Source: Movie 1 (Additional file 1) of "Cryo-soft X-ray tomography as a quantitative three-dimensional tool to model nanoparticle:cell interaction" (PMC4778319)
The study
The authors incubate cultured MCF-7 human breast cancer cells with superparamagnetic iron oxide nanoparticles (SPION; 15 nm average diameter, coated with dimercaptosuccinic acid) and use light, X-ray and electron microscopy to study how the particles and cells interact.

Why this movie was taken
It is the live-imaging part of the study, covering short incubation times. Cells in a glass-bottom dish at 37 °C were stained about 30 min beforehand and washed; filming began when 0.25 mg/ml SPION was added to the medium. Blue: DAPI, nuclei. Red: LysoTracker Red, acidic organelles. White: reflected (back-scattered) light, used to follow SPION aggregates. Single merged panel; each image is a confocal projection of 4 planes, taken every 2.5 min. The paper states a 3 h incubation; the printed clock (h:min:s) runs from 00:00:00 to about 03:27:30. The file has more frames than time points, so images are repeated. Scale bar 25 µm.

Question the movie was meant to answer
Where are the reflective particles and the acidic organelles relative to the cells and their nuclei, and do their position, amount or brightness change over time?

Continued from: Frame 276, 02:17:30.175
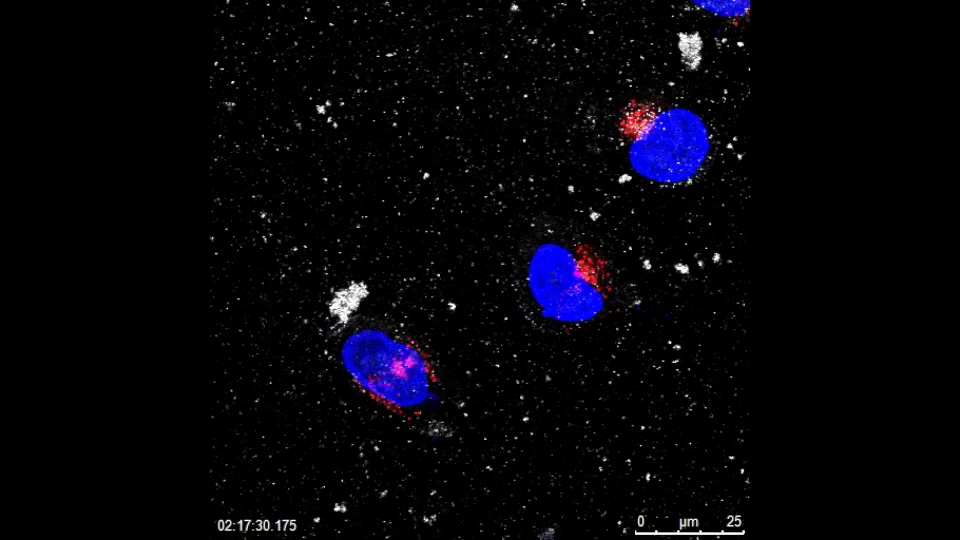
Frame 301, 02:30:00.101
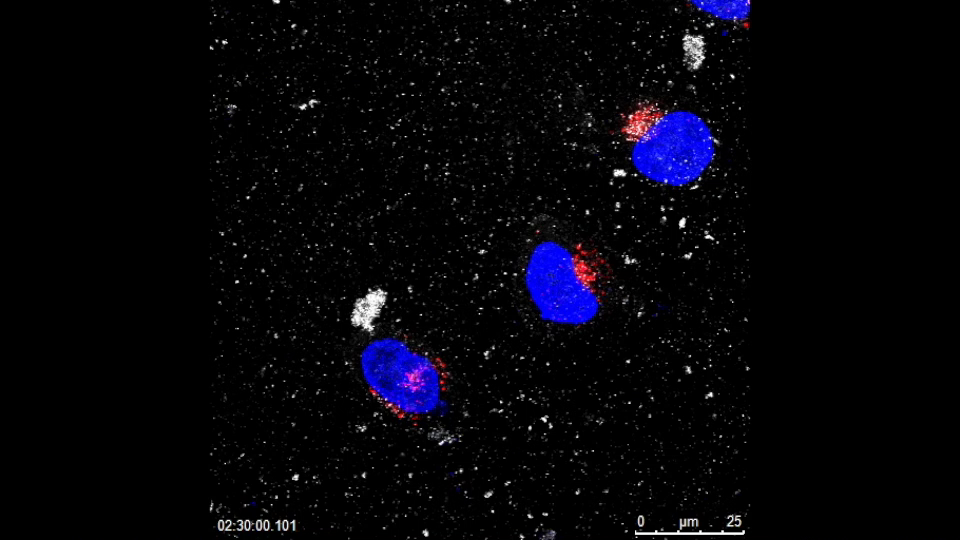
The elongated cell keeps creeping toward the central cell's side of the field. After allowing for drift, its nucleus advances about 3 µm, and the large SPION aggregate trails it by about 4 µm, ending slightly closer. The faint strands at the aggregate's base fade as this happens, which fits a contracting rear dragging an adhered clump, though focus could hide them. The clump stays whole outside the nuclear region. A dim DAPI-positive body at the opposite nuclear end travels along, so it is probably attached debris, a micronucleus or a nuclear bleb.

The central nucleus's narrow notch opens into a broader, deeper hollow, about 1.5 µm deep, so the indentation grows rather than relaxing. Its acidic vesicles stay gathered there; those over the elongated nucleus only reshuffle. Sustained force or crowding at that site fits better than elastic recovery.

In the rounder cell, fine bright reflection climbs to about 30% of the LysoTracker cluster's area, still near 1% over the nucleus. The central cell's cluster reaches about 5%, a much weaker enrichment, while the elongated cell's shows no sustained rise. This strengthens the case for SPION in or near acidic organelles, unevenly between cells, but the projection cannot prove they are inside.

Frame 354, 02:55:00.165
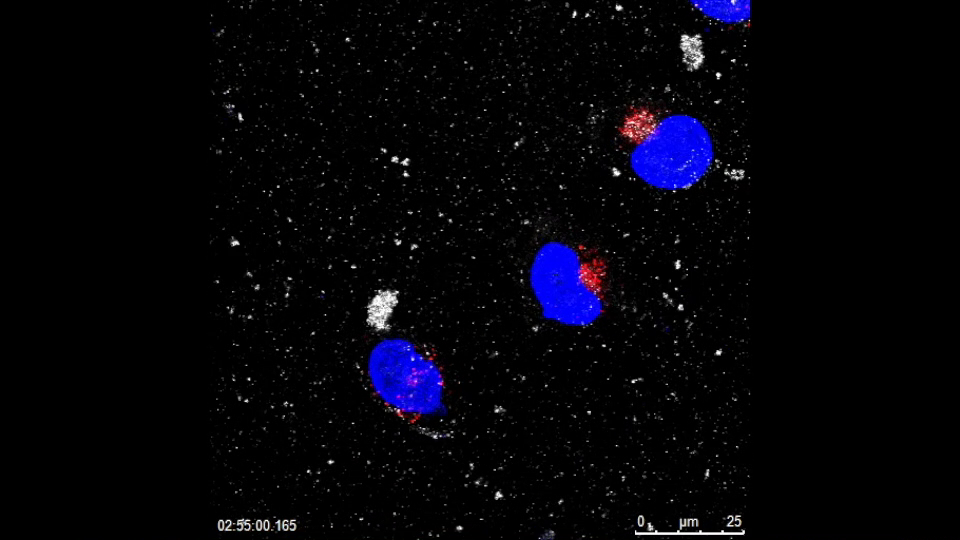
The rounder cell adds to the case that SPION associate with its acidic organelles: fine bright reflection stays over the compact LysoTracker cluster throughout, near 25% of its area, easing to about 20% at the end, while the nucleus stays at or below about 1%. A signal shared by the whole projection should not favour one compartment so consistently. Even so, particles on the overlying membrane or intrinsic reflection remain possible. The central cell's cluster holds a weak enrichment of about 4 to 6% at most time points, and the elongated cell shows no sustained one.

The central nucleus's concavity shallows to about 1.2 µm near 02:45, then deepens again to about 1.5 µm as LysoTracker vesicles pack into it; the rounder nucleus also flattens beside its cluster. In the elongated cell the vesicle group over the nucleus loosens and dims, yet the shallow nuclear dent stays at about 0.7 µm. That weakens a simple link between vesicle clustering and nuclear denting, though focus or dye fading could thin the vesicle group.

After allowing for drift, the elongated cell's large aggregate moves about 3.5 µm and turns slightly more upright, nearly three times its nucleus's advance. Surface or cortical forces therefore probably reposition it, beyond passive towing. It stays whole, without visible engulfment.

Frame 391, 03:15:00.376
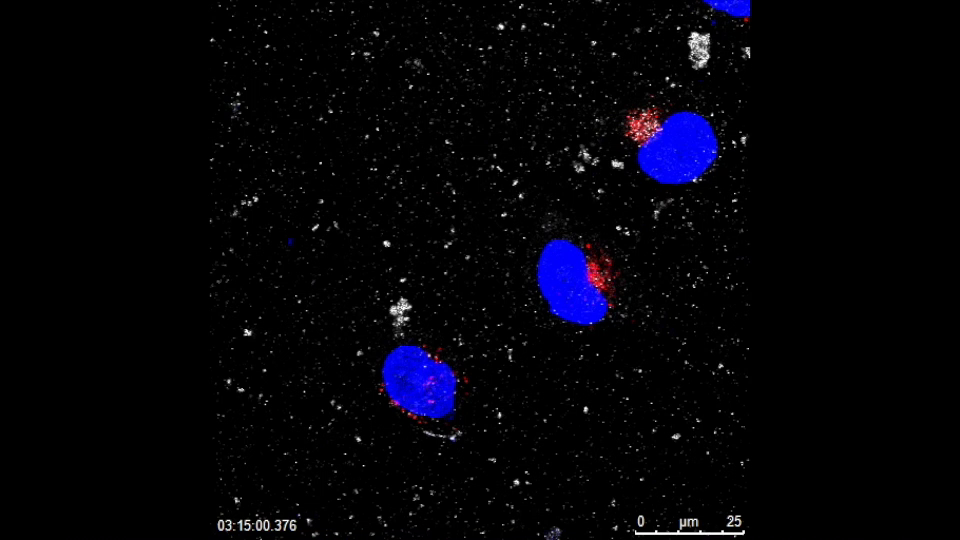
The elongated cell's large SPION aggregate, intact until now, loses more than half its visible mass at the cell margin. It dims and narrows gradually through 03:10, then abruptly thins to a small, dimmer, lobed remnant by 03:12:30, which persists at 03:15. The clump beside the rounder cell keeps its size and brightness, so a general loss of focus or reflection is unlikely. Cell traction may have pulled pieces loose, or part of the clump may have lifted out of the imaged planes. Uptake is possible, but no matching reflective mass appears over the acidic vesicles.

After allowing for drift, this nucleus moves about 2 to 3 µm, bringing it closer to the thin reflective edge at its far end. The shallow dent on its side deepens to about 1 µm while the overlying vesicle group scatters, so denting does not require compact clustering. The central nucleus's hollow becomes shallower, to about 1.1 µm.

In the rounder cell, fine bright reflection remains near 20% of the LysoTracker cluster's area against about 1% over the nucleus, without a further rise. Association with acidic organelles therefore persists, but lysosomal delivery remains unproven.

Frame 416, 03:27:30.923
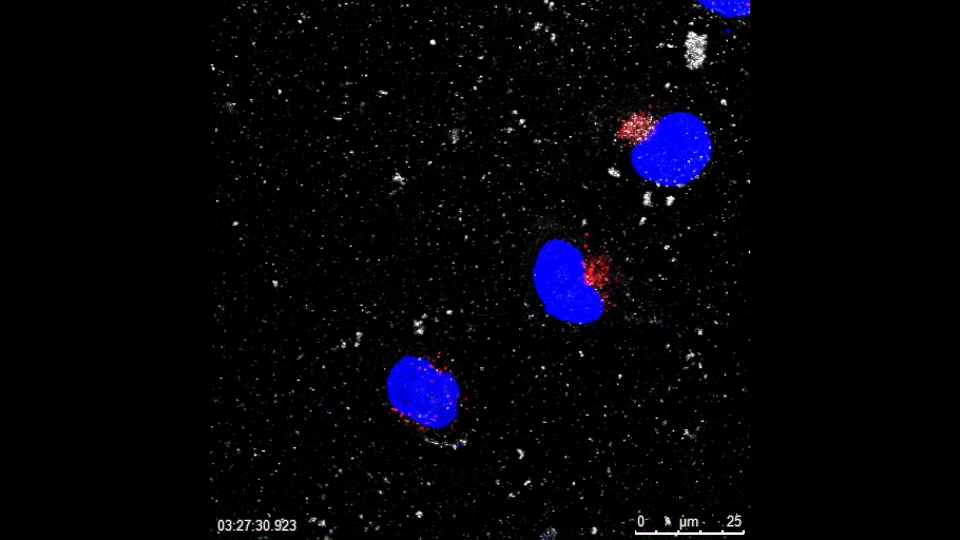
The elongated cell loses the rest of its large SPION aggregate: the remnant becomes two small pieces by 03:20 and is gone by 03:22:30. This stepwise loss favours break-up and detachment, although removal from the imaged planes is possible. LysoTracker vesicles gain no matching reflective mass, which argues against bulk delivery. A small aggregate nearby at the end may be a fragment or a new arrival. After allowing for drift, the nucleus moves about 3 µm away from the clump's former site, and the thin reflective edge ahead travels with it, suggesting that the cell body advances as a unit. Vesicles over the nucleus scatter while its shallow dent persists.

The central nucleus's concavity deepens modestly, to about 1.4 µm, while the rounder nucleus is flattened rather than clearly indented beside its acidic cluster. In the rounder cell, fine bright reflection holds near 20% of that cluster to the end, supporting SPION association with acidic organelles. The central cell's cluster shows only a weak excess, about 3%, and the elongated cell's sparse vesicles none that lasts. Without depth resolution or a late rise, delivery inside lysosomes remains plausible, not shown.

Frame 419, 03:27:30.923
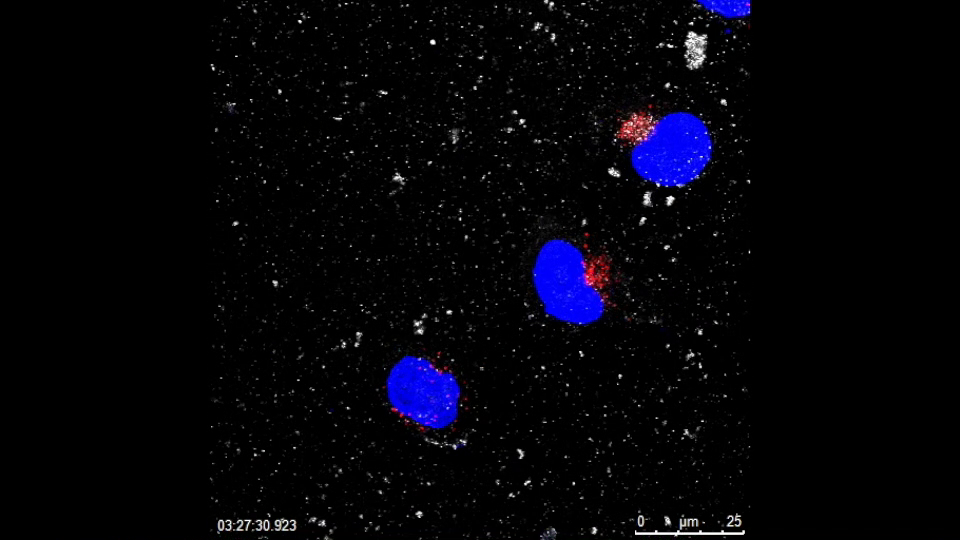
The cells do not advance here: the clock stays at 03:27:30 and the same image is held, so the unchanged vesicles and SPION do not show that transport or uptake has stopped.

As an endpoint, the three cells differ. Fine reflective specks pack the rounder cell's LysoTracker cluster, while its larger neighbouring aggregates stay separate from it. The central cell's equally compact cluster has few specks, and the elongated cell's scattered acidic vesicles show no accumulation. If the specks are SPION, the difference could reflect unequal uptake or trafficking, since a tight juxtanuclear cluster alone does not predict reflective signal. Earlier work found these particles with LysoTracker-positive organelles in MCF-7 cells after 24 h (PMC4403785), so delivery here is plausible, but without depth resolution only association is supported.

The unfragmented nuclei give no sign of death in these cells. LysoTracker signal is weak compared with the first half hour in all three, and nearly gone in the elongated cell, so preserved acidity cannot be claimed for that cell; bleaching, dye loss or focus may equally account for it.

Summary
MCF-7 cells handle surface-bound SPION with adhesion and probably actomyosin, while acidic late endosomes and lysosomes hold a juxtanuclear position that, in one cell, becomes strongly reflective. At 00:00, LysoTracker vesicles sit mainly on one side of each nucleus and most aggregates lie outside the cells; fine specks between cells are almost all replaced every 2.5 min, so most are probably suspended. By about 00:30 the elongated cell draws a large aggregate to its margin, the nucleus-to-aggregate distance falling from about 40 to 20 µm, half of it between 00:12 and 00:22. It holds and repositions the aggregate without visible engulfment as its nucleus later advances toward its former tail. The aggregate loses over half its mass between 03:10 and 03:12:30 and is gone by 03:22:30, probably shed, although it could have left the imaged planes. In the rounder cell, the acidic cluster slides from over the nucleus to beside it between about 00:40 and 02:20, while fine reflection builds up over it from about 00:35, peaks near 02:30 and then eases to a plateau. The central cell's acidic cluster tightens, and its nucleus hollows beside it from about 01:10 and stays hollowed. No nucleus followed throughout fragments or divides.

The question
The movie answers it partly. Position: large aggregates stay outside the nuclear regions and separate from most LysoTracker signal, while acidic vesicles remain perinuclear and reshuffle. Amount: bright reflection covers about 1 to 2% of the rounder cell's acidic cluster before 00:25, 8% at 00:50, 17% at 02:00, 30% at 02:30 and about 20% from 03:00, while its nucleus stays near 1 to 2%. The central cell reaches only about 5% from 02:25 and the elongated cell shows no sustained rise, so association is real but uneven. It fits electron microscopy of the same kind of particles in MCF-7 vesicles from 0.5 h (PMC4403785). Four projected planes cannot show whether particles are inside lysosomes. Brightness: LysoTracker signal falls in all three cells, by about half in the rounder, 70% in the central and over 90% in the elongated cell, while nuclear DAPI rises at least three- to six-fold. Bleaching, dye loss, continued dye entry, membrane damage and focus all remain possible, so brightness is weak evidence for pH.

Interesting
First, the rounder cell's acidic cluster becomes reflective while its neighbours' hardly do, suggesting uneven uptake or trafficking. I am fairly sure of the local rise, less that it is SPION inside lysosomes, because the cluster also compacts and shifts. Single-plane z-stacks with the lysosomal membrane marker LAMP1, particle-free controls, many cells, and correlative electron or X-ray tomography would test it.

Second, the elongated cell reels in, carries and loses a large aggregate. This may be adhesion-based handling of cargo too large to engulf. I am fairly sure of the transport, less of its mechanism. Imaging labelled actin and membrane in 3D, with blebbistatin or integrin blockade, would test it.

Third, the central nucleus hollows beside its acidic cluster to about 1 µm by 01:30 and about 1.5 µm by 02:30, fluctuating by up to about 0.5 µm but never flattening again; the elongated nucleus gains a shallower dent and the rounder one only flattens. Centrosomal or actomyosin force is plausible, and crowded vesicles are an alternative. I am confident of the shape change, moderately of its link to force. Particle-free controls, labelled centrosomes and lamin, nocodazole, and reduced DAPI illumination would separate force from SPION or light stress.

